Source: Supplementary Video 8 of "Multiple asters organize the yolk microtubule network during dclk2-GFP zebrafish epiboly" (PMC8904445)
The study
The authors image how microtubules are arranged around the large spherical yolk cell of early zebrafish embryos, using the transgenic line Tg(Xla.Eef1a1:dclk2a-GFP), and ask where in the yolk cell microtubules are nucleated and grow.

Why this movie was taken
It belongs to the experiments on microtubule polymerization. Live dclk2-GFP embryos were injected at the one-cell stage with EB3-mCherry mRNA. dclk2-GFP (green) binds and labels microtubules; EB3-mCherry (red) binds the plus ends of growing microtubules. The view is of the yolk syncytial layer, the layer of yolk cytoplasm holding the external yolk syncytial nuclei (e-YSN), around the time these nuclei divide; nuclei are not labelled. Three panels show the same field: EB3 left, microtubules centre, merge right. Confocal laser scanning microscopy, 33 time points every 89 s, about 49 min; the clock in the frames is in seconds. Scale bar 10 µm. Exact stage and orientation are not stated.

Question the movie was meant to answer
Where is the EB3 signal relative to the microtubules, and how do both change over time as the yolk syncytial nuclei divide?

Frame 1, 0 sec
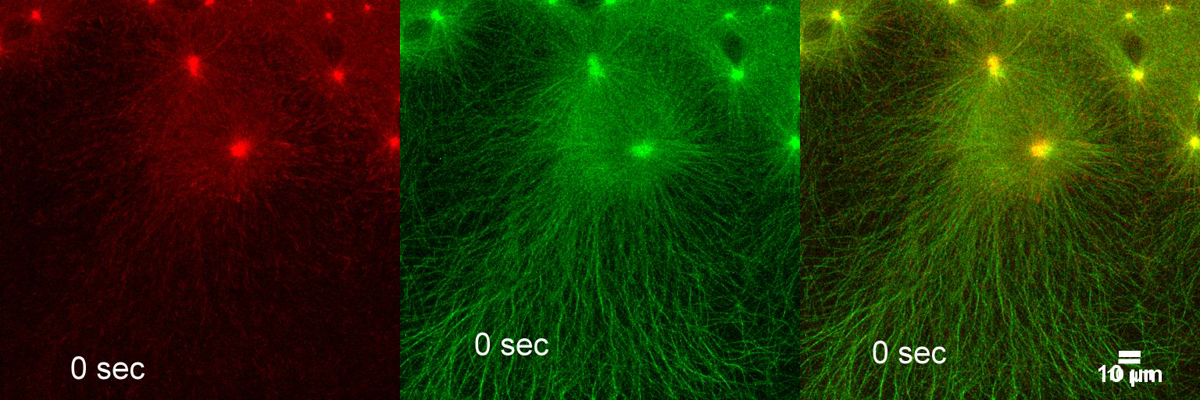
The yolk syncytial layer is a shared cytoplasm at the surface of the yolk cell, where many nuclei sit without membranes between them. Each nucleus is normally accompanied by centrosomes, which act as microtubule-organizing centres: they anchor minus ends while plus ends grow outward. In other work, the long arrays reaching from this layer over the yolk have been implicated in epiboly. dclk2-GFP shows the microtubule lattice, whereas EB3-mCherry marks only ends that are adding tubulin, so comparing them asks where growth is concentrated and whether that changes as the nuclei divide.

At the start, the layer holds an extensive, interphase-like array. Several compact centres are rich in both markers, consistent with many microtubules starting growth there, although EB3 can also bind centrosomes directly. From the two most prominent centres, microtubules fan out for many tens of micrometres into the nucleus-free yolk cytoplasm, where EB3 is much weaker and appears as short dashes among the fibres, probably growing plus ends. Dark, rounded gaps beside some centres are probably nuclei excluding dclk2-GFP. The two prominent centres, with hazy signal between them, may be a separated centrosome pair serving one nucleus, but without a nuclear label their mitotic stage remains uncertain.

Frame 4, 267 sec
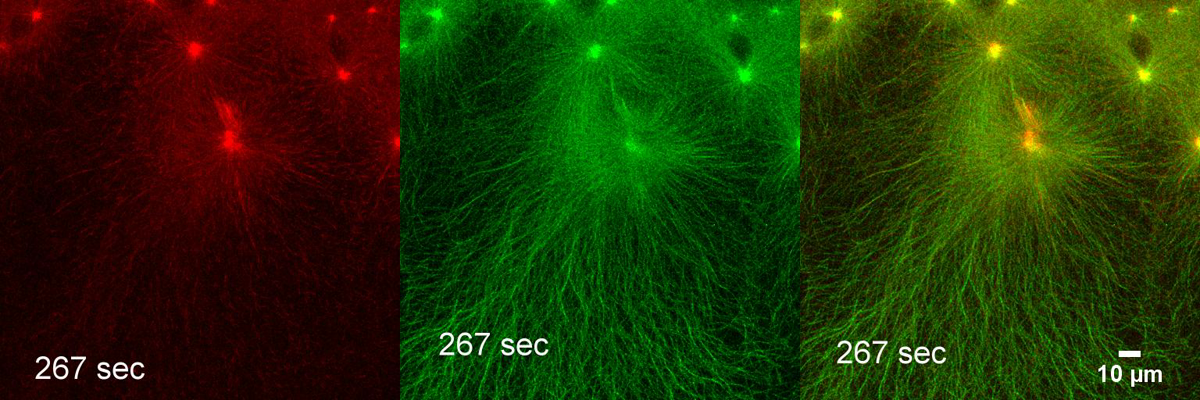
The lower of the two prominent centres starts reorganizing its microtubules while the long array over the yolk stays in place. EB3 first gathers in faint streaks on its side toward the upper centre by 178 seconds, and by 267 seconds these have become a dense bundle roughly 15 µm long. EB3 streaks leading into the yolk also become more distinct. dclk2-GFP brightens far less in the bundle, showing only a thin, curved fibre there, and weakens at the centre itself. This mismatch suggests many young, growing ends packed together, although dclk2 may also bind these microtubules poorly.

The directional bundle probably marks early spindle assembly, as centrosomes raise nucleation on entry into mitosis. It could instead be growth guided along a nuclear surface, since a darker area lies beside it. The upper centre becomes more compact but forms no such bundle, and the neighbouring centre keeps its nucleus-like gap, so this change is local so far.

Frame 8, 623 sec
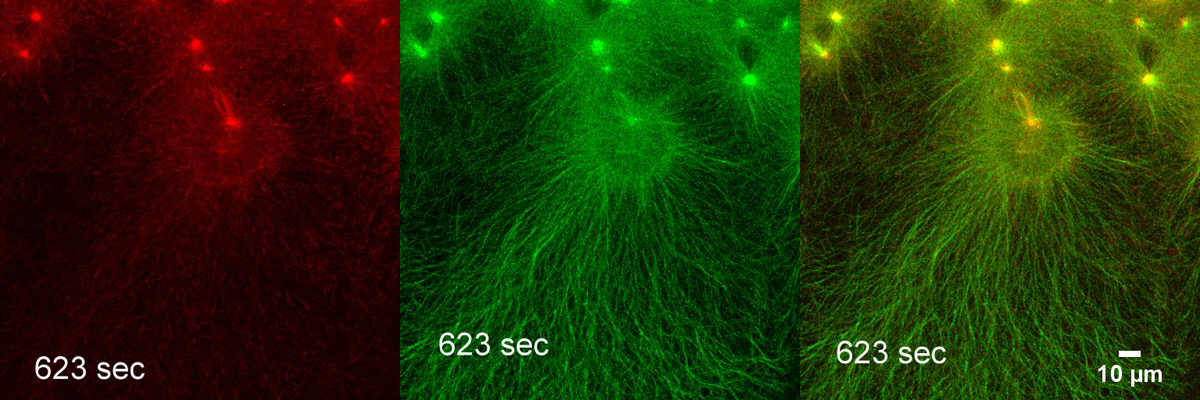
The two prominent centres are now both dividing their microtubule-organizing material, so the change is no longer confined to the lower one. The upper centre elongates by 356 seconds and is clearly two foci by 445; the smaller moves toward the lower centre, ending roughly 12 µm from its partner. The lower centre splits over the same period, but the focus on its yolk-facing side loses EB3 and is barely visible by 623 seconds, through disassembly or by leaving the focal plane. Near-simultaneous splitting suggests a shared cell-cycle signal separating paired centrosomes.

The EB3-rich bundle thins into a few curved strands ending at the surviving focus. A forming spindle and a late-mitotic one both remain possible.

Around the lower centre, the aster hollows out: long dclk2-labelled fibres now begin at the rim of a hazy, rounded zone. Microtubules there have probably shortened or been released, while the outer array persists. Neighbouring centres keep their nucleus-like gaps and are not visibly hollowing.

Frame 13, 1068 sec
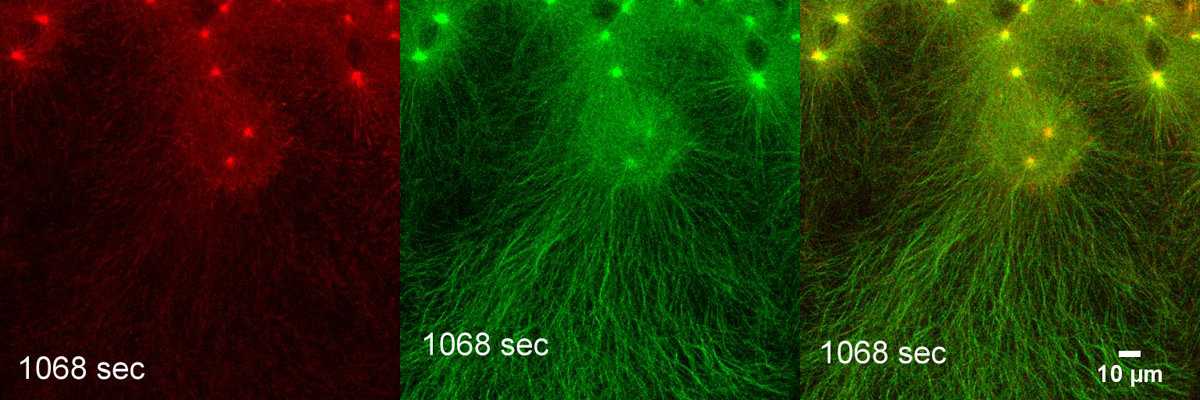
The lower centre now keeps two separate organizing foci while the directional bundle between the prominent centres comes apart. The yolk-facing focus regains EB3 at 712 seconds and brightens by 801, so its near-disappearance at 623 was temporary, most simply a shift in focus. It then stays about 16-17 µm from its partner, while the upper pair widens from roughly 13 to 19 µm. The EB3-rich strands fade to almost nothing by 979 seconds.

A dissolving bundle with a split centre at each end now favours late mitosis, with each pole's centrosomes separating for a daughter nucleus. Neighbouring nucleus-like gaps are similarly flanked by paired foci, but no such gap is yet visible between either new pair. The outer focus of the upper pair instead comes to lie about 10 µm from the middle of an older gap on its far side, present since the start, so which nucleus it serves is uncertain.

The hazy zone spreads toward the upper centre, with a faint EB3-bearing rim clearest from 712 to 890 seconds; growing ends probably gather there. The long dclk2-labelled array still starts at this edge, so it persists without visible continuity to the foci.

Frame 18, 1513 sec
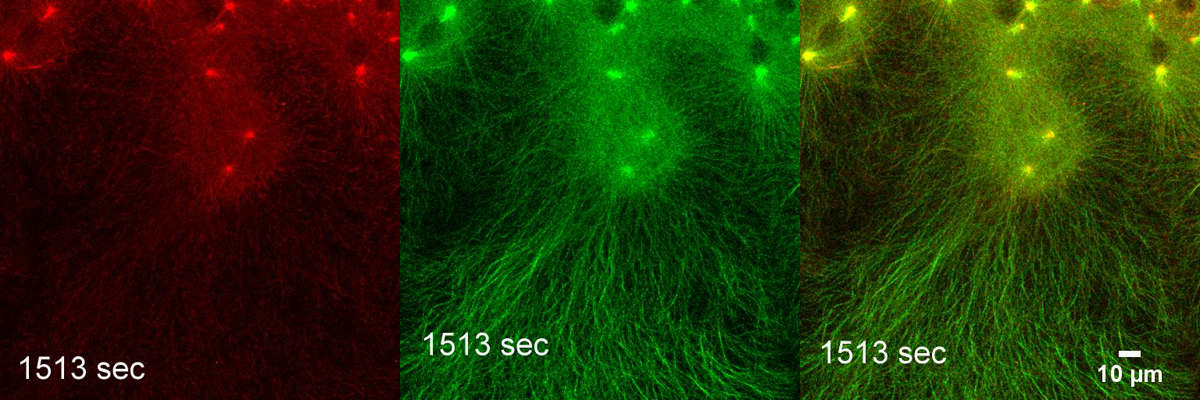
The lower centre's two foci are recovering as organizing centres. Both gain dclk2-GFP, mostly from 1335 seconds onward, and they move apart slightly, from about 16 to 19 µm. This suggests microtubules are starting to accumulate around them again, but no long fibres yet run from the foci through the hazy zone. The long yolk array still begins at its rim, so rebuilding lags behind separation. No clear nucleus-like gap has appeared between them, leaving exit from mitosis probable but unproven. The nearer upper focus also becomes elongated from 1335 seconds, either beginning to subdivide or changing orientation.

The neighbouring centre at far left now changes too. Its paired foci spread from roughly 21 to 28 µm around the dark gap. By 1513 seconds its yolk-facing focus sends out a curved, EB3-rich strand that ends about 22 µm away. The strand runs through cytoplasm roughly 15 µm from the middle of the gap, not along its surface, and does not point at the partner focus. It is therefore probably a burst of growing microtubule ends leaving this centre. The gap stays clearly outlined, so nothing here shows this nucleus entering mitosis.

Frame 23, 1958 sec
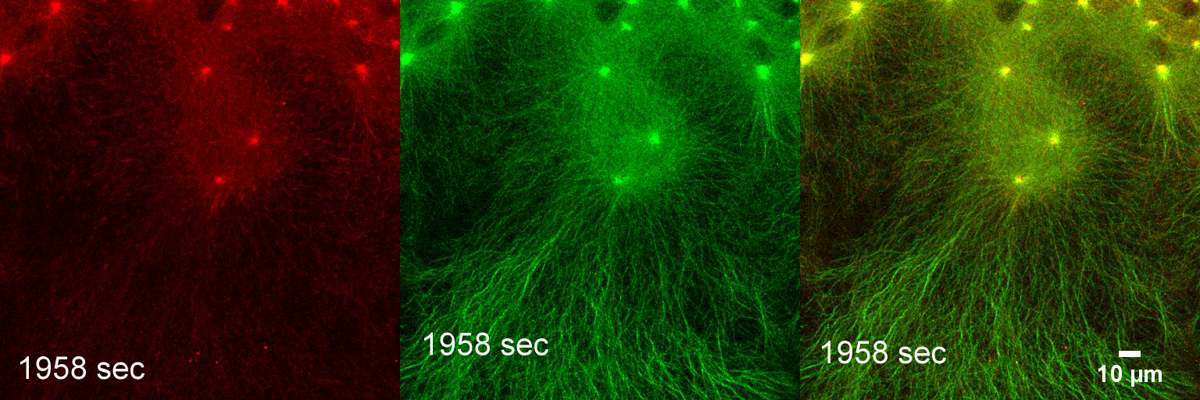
The lower centre's two foci are now becoming asters again. They separate further, from about 19 to 25 µm, and short dclk2-labelled fibres radiate from the inner focus by 1958 seconds. The yolk-facing focus reaches the rim of the hazy zone, where EB3-bearing streaks run from it toward the long yolk array. This probably reflects renewed outgrowth, with the centrosome regaining contact with microtubules that persisted through division; whether old fibres are recaptured or new ones grow among them is unresolved. No clear nuclear gap lies between the foci.

The nearer upper focus becomes compact again by 1869 seconds, so its elongation was more likely reorientation or transient fibre growth than lasting subdivision. At far left, the EB3 strand lengthens to about 27 µm by 1602 seconds and then fades, while the dark gap persists and its foci spread to about 34 µm. That fits a short burst of outgrowth around an intact nucleus.

The right-hand neighbouring centre extends a long bundle into the yolk from 1691 seconds, labelled by both markers and later splayed, consistent with active growth from this centre too.

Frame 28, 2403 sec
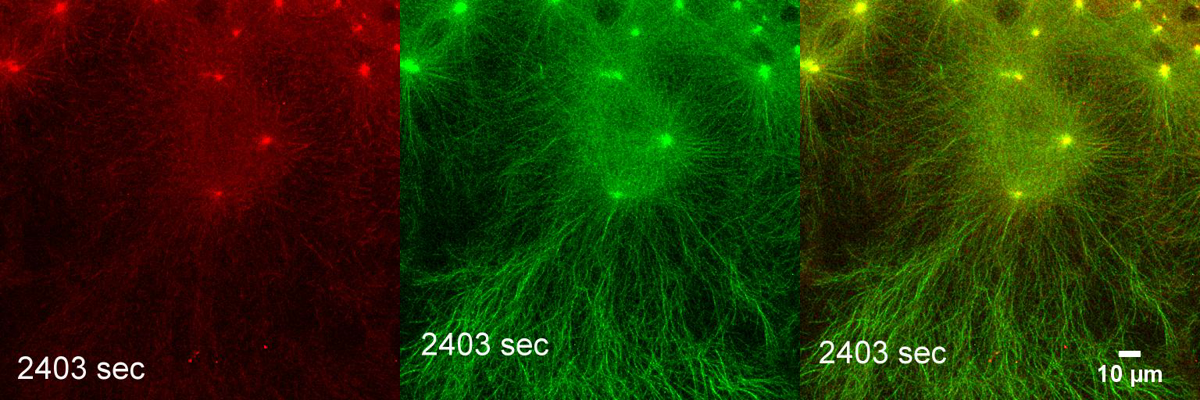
The lower centre's two foci are now working as separate asters at the edges of the hazy zone. They move apart from about 25 to 34 µm, and the inner one grows lopsidedly: by 2225 seconds, EB3 streaks and dclk2-labelled fibres fan from it beyond the rim, while fibres toward the zone's interior stay short. The yolk-facing focus sends a straight EB3-rich streak yolkward from 2047 seconds, reaching roughly 30-40 µm by 2136. The EB3 is weak again by 2314 to 2403, while dclk2-labelled fibres remain along this path. This looks like one pulse of growth beside the persistent array, and it strengthens the case for reconnection. In zebrafish zygotes, dynein pulling moves separating asters apart (PMC7759381); similar pulling could act here, but pushing between the foci is also possible.

The nearer upper focus elongates again from 2047 seconds into a bar about 10 µm long. EB3 stays strongest at one end, with only a weaker second spot by 2314, so a bundle on one side of a single centrosome is as likely as a separating pair.

At far left, the dark gap is stretched between foci about 36 µm apart but remains outlined, so nuclear envelope breakdown is not indicated. The lower centre still shows no definite daughter nucleus.

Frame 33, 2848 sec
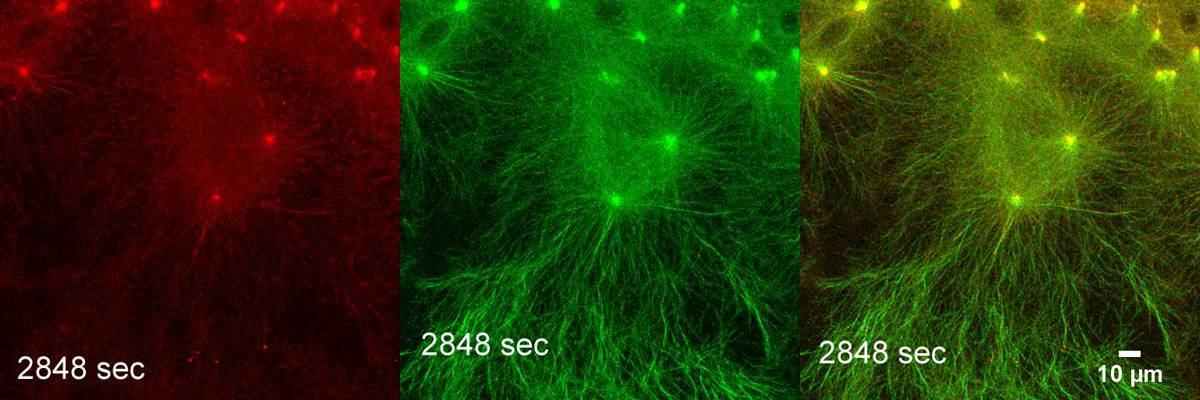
The lower centre's daughter asters are now rebuilding long arrays while their separation slows, from about 34 to 37 µm. The yolk-facing focus starts a second pulse of growth along its yolkward path: an EB3-rich streak about 15 µm long at 2492 seconds reaches roughly 25 µm at 2670 and 38 µm at 2848. A lateral bundle reaches roughly 30 µm at 2759 seconds and 55 µm at 2848, about 17 µm per minute, a plausible microtubule growth rate. EB3 along its length suggests staggered growing ends in a bundle, so new outgrowth now adds to the persistent array. The inner aster also lengthens outward, but no definite nucleus appears between the two.

The right-hand centre splits from 2670 seconds into two foci about 6 µm apart beside a nucleus-like gap that has grown fainter but persists, consistent with centrosome separation before mitosis. At far left, the gap is still outlined and its centre sends fibres carrying both markers into the yolk, so outgrowth there does not require division. The upper bar shortens around a single EB3-rich spot by 2670, then spreads again, and remains unresolved.

Overall, EB3 stays concentrated at centres and transient bundles, while much of the dclk2-labelled yolk array persists.

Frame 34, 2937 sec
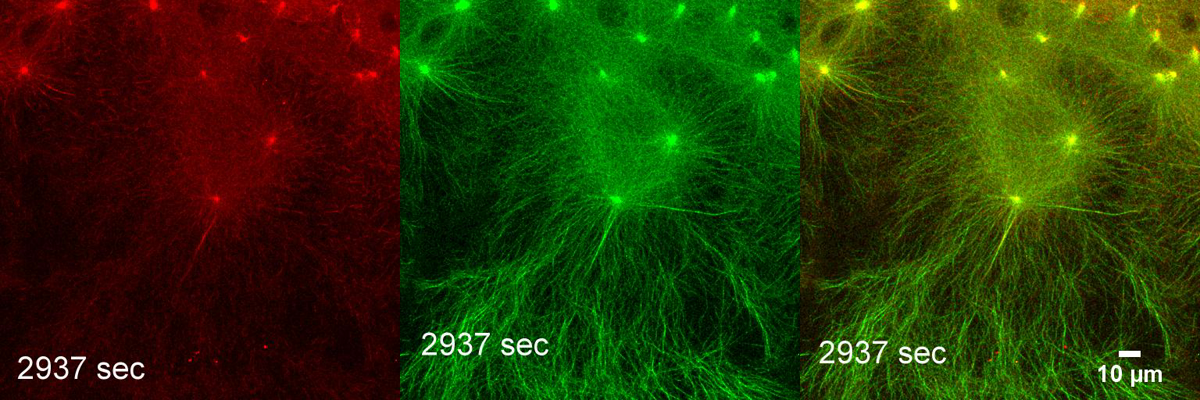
The yolk-facing aster pushes both of its young bundles farther, but growth on the lateral one has moved outward. EB3 weakens along most of the lateral bundle's former length and now appears as short dashes toward and beyond its old end, out to roughly 70 µm. The dclk2-labelled lattice lengthens from about 55 to 60 µm and becomes brighter and sharper behind them. The microtubules there are therefore probably still growing near the tip, while the lattice left behind matures. dclk2 may load onto it late, or the fibres may be packing more tightly. The yolkward EB3 streak becomes straighter and brighter and reaches about 45 µm, up from roughly 38 µm. dclk2-GFP also brightens along it but is strong over a shorter stretch, as expected if EB3 reports the newest lattice first.

The older curved fibre bundle farther out in the yolk barely shifts, so local bursts of growth are being added to a persistent network. The daughter asters stay about 38 µm apart, with no definite nucleus visible between them. The nearer upper focus is a single, dimmer, compact spot, which weakens the case that its bar was a separating centrosome pair.

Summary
The yolk syncytial layer builds microtubules from centres near its nuclei, and these feed a long array over the yolk. At 0 seconds the two prominent centres carry dense asters continuous with this array. By 267 seconds the lower centre forms an EB3-rich bundle toward the upper one, and by 623 both centres are splitting. The lower aster hollows out, leaving long fibres that begin at the rim of a hazy zone, and the bundle is nearly gone by 979. This sequence probably reflects mitosis, late mitosis by the time the bundle dissolves, with short centrosomal microtubules, but no nucleus or chromosome is labelled.

From 1335 seconds the lower centre's two foci regain dclk2-GFP. They separate from about 16 to 38 µm by 2937, and from about 1958 they rebuild asters, mainly outward. The yolk-facing aster grows in pulses: a yolkward EB3 streak at 2047–2225, a second from 2492, and a lateral bundle from 2759. Neighbouring centres keep nucleus-like gaps throughout, so division is not synchronous across the field. The yolk array persists and becomes coarser, with thicker bundles and clearer spaces between them.

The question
The movie answers this partly. EB3 location is clear: it is strongest at the centres throughout (0, 1513, 2937 seconds), appears in transient bundles (178–890, 1513–1602, 2047–2225, 2492–2937), and is weak and scattered along the dclk2-labelled yolk array. Growth is therefore concentrated near the centres, although EB3 may also bind centrosomes directly, so bright foci alone do not prove nucleation there. The changes over time are also clear: bundle formation, focus splitting, aster hollowing (623), separation (1513–2403) and regrowth (1958–2937). Linking them to nuclear division is inference, because mitotic stages and daughter nuclei are not seen. EB3-rich strands also arise beside an intact gap at far left, so a strand alone does not mark mitosis. Frames 89 seconds apart cannot track individual plus ends.

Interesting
First, the outer array survives while the aster clears around the lower centre (623–1513 seconds). Its fibres may be anchored or stabilized away from centrosomes. Other authors have suggested that this longitudinal array becomes non-centrosomal once the yolk nuclei stop dividing (PMC12912265). I am confident of the persistence, less of the cause. Labelling CAMSAP proteins, or cutting fibres at the rim with a laser, would test this.

Second, the lateral bundle gains dclk2-GFP as EB3 shifts toward its far end by 2937 seconds, suggesting a wave of growth that leaves a maturing lattice behind. Confidence is moderate, since this is one bundle over one interval. Faster imaging with tubulin and dclk2 labels would separate lattice maturation from late dclk2 binding or tighter packing.

Third, the daughter asters grow mainly outward as they separate, while the yolk array becomes coarser. Outward pulling could both spread the asters and gather fibres, but this is speculative. Overall dclk2-GFP does not decline, which argues against bleaching; focus drift remains possible. Dynein inhibition or laser cutting on either side of a focus, with a histone marker to time division, would test it.

